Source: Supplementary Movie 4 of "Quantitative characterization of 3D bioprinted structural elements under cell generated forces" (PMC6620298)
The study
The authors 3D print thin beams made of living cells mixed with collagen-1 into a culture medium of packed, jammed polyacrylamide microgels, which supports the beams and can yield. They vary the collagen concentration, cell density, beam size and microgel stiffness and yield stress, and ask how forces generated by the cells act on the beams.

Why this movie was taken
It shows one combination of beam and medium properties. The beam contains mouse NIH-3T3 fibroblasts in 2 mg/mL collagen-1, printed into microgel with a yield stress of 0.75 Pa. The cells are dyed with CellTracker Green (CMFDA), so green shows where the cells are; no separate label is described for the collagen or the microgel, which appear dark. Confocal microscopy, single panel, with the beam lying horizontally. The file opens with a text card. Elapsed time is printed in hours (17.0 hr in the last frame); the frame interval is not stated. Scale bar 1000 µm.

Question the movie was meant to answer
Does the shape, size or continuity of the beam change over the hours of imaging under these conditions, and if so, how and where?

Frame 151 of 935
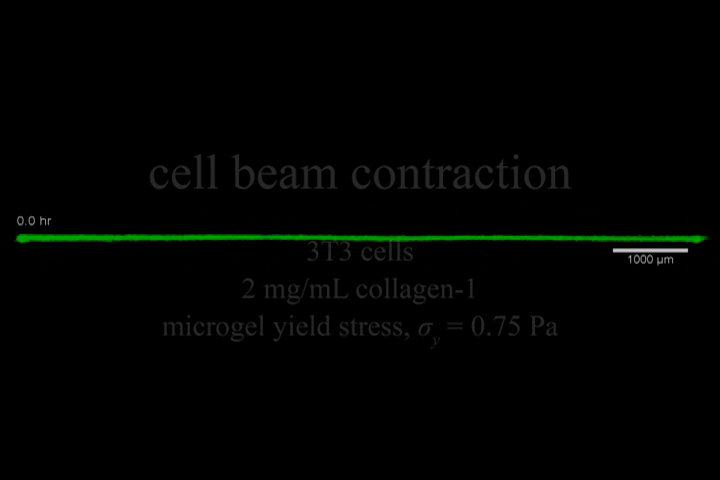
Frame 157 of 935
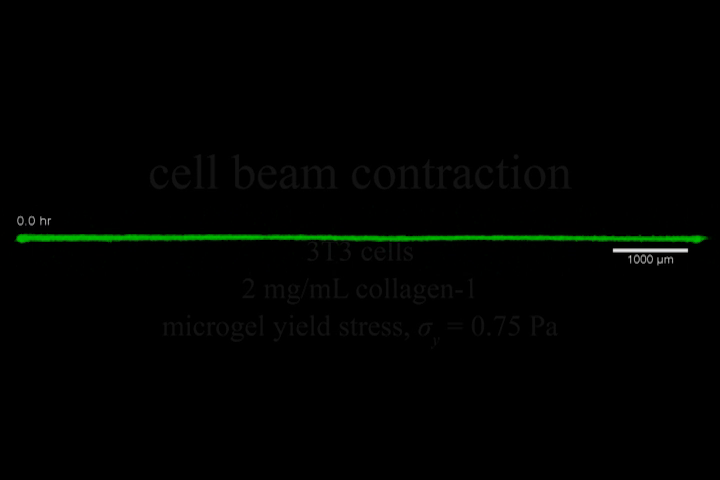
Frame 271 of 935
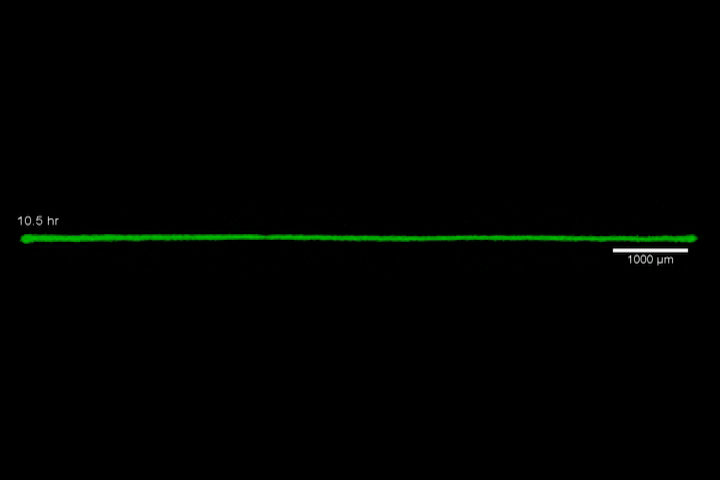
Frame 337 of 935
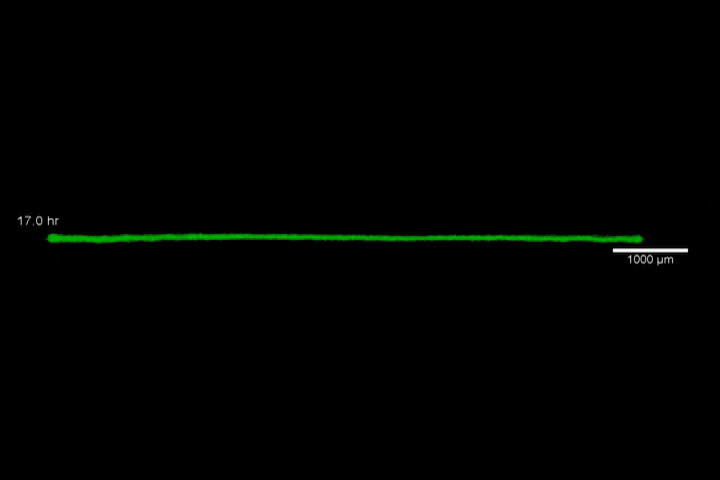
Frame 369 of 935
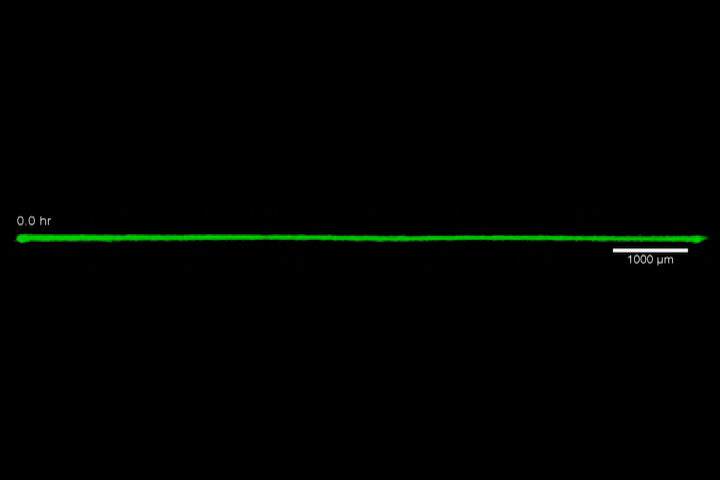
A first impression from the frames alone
The still point and the least-compacted stretch do not coincide, so late drift toward the blunt end is not excluded. By 17 hr the tapered end has moved about 0.65-0.7 mm and the blunt end about half that, around a still point roughly 3 mm from the blunt end. The notes also place the weakest compaction near the geometric middle. In a free beam sliding through yielded microgel, tension should peak and shortening be least where the beam does not move relative to the microgel, so the two places should match. Force balance sharpens the problem: inertia is negligible, so total drag on the two arms must be equal. A 6 mm and a 3 mm arm balance only if drag per length is about twofold higher on the shorter arm. The blunt third is thicker, but it does not look twice as thick. A simple alternative is symmetric contraction of about 0.5 mm per end plus about 0.16 mm of drift of beam or medium toward the blunt end. With about 13% fairly uniform shortening, that alone puts an apparent still point about 1.2 mm off centre, near the observed place. This weakens the notes' argument that a still stretch makes drift unlikely. Otherwise drag or traction must be genuinely uneven.

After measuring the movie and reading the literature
Shrinking tissue beam's still point sits off centre
In one film, a printed strand of cells first shortened from both ends around a motionless middle, then from about 13 hours shortened along its whole length while its middle shifted about 0.14 mm, so the spot that ends up unmoved is not the spot that shortened least.

The test that would settle the cause, tracking the medium around this beam, cannot be done: nothing outside it is trackable. What follows is secure motion and untested cause, from one beam.

A thin beam of fibroblasts in collagen shortens inside a soft, yielding microgel. The first reader saw that the unmoved spot lies a third of the way along while the least-compacted stretch lies near the middle, and concluded that drift was not excluded.

The observation holds. At 17 h zero displacement lies 2.9-3.0 mm from the blunt end of a beam first 9.2 mm long, and shortening is weakest at 4.0-5.2 mm (-6.7%, against -10 to -17% elsewhere). Four other tracker settings agree, and an artificial contraction plus drift was recovered within a pixel. Tile seams distort short stretches, and the tapered tip jumps at 13.5-14 h, so edge positions overstate that end's travel.

Separating time largely removes the puzzle. At 10-12 h the ends move at +28 and -30 µm/h around a still core almost 5 mm long. From 13 h the whole beam shortens and its middle shifts toward the blunt end at about 34 µm/h, 140 µm in four hours. The reader's premise, least shortening at the still point, holds early. It fails late, when shortening there (about -3.1%/h) matches the fastest stretch. The two spots mostly record different phases, so their mismatch alone does not show drift.

The force-balance argument survives. The blunt arm is 1.25 times wider, not twice. Balancing drag needs medium moving at 23-31 µm/h toward the blunt end, little changed by end resistance, or drag uneven for unseen reasons. Evidence is mixed. In Movie 2 debris outside the beam moves 145 µm in 7 h, so such motion occurs, but that beam's centre moves only 47 µm, so it does not simply follow. In Movie 4, background tile steps sit 3-8 px further left late than early, so a shift of the image frame is possible too. I put drift of some kind at about 65% and uneven drag at 30%.

Movie 2, the one comparable beam, repeats the early end-first shortening but not the off-centre still point. The paper reports whole-beam contraction and a friction limit in 30 mm beams; I found no displacement map, still point or drift control. Its Fig. 4a lines up one end of each beam, hiding end asymmetry. Edge-first contraction spreading inward is known in actomyosin sheets (PMC6018151). This is a new case of a known kind.

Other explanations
1. Symmetric contraction plus pure drift (the reader's arithmetic): size fits (midpoint -153 µm, end average -158 µm), but only after ~12-13 h. A version of the best explanation.
2. Uneven drag or anchorage without drift, ~30%: needs about 1.65 times more drag per unit width on the blunt arm beyond its width. Contraction and sliding start together, which fits; no direct evidence; bulb resistance alone fails.
3. Image-frame or stitching shift, ~20%, NOT excluded. I earlier took the tile steps as fixed; a cleaner first-pass test put them at x=194 -> 186 and 431 -> 428. The two disagree and compression blocks limit precision. It would be a non-biological form of drift.
4. Regional contractility, ~5%: changes speeds but not total force balance; measured speeds were used in a check.
5. Premise that the still point must shorten least: holds early, fails late in this beam. In Movie 2 the middle ends at -40 to -44% against -29 to -40% at the ends.

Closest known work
PMC6620298 (source, opened): same beam; axial contraction and a friction-dominated limit for long beams; no displacement or strain map in what I read.
PMC6018151 (opened, selected passages): nearest known. Actomyosin sheets contract from their boundaries and then inward because uniform active stress is unbalanced only at the edges, with velocity profiles changing between phases. Same edge-first logic; differs in poroelastic solvent friction, discs, seconds to minutes, no cells, no yielding medium.
PMC5067607 (abstract only, not opened): boundary force balance steers active gel contraction.
Left as new: for one cell-collagen beam, a displacement map with a two-phase time course and an off-centre still point of untested cause.

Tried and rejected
Edge tracking alone (tip jump at 13.5-14 h). Off-beam debris in Movie 4 (none trackable). Beam texture boundaries at x~185-195 and 425-437 as a drift gauge (they move while nearby material does not). Background tile steps: the a check version may have mixed neighbouring time points because its loop offset was not checked; the first-pass version replaces it and is inconclusive. Movie 3 as a control: kymograph only, fragments dominate. End-cap resistance: negligible.

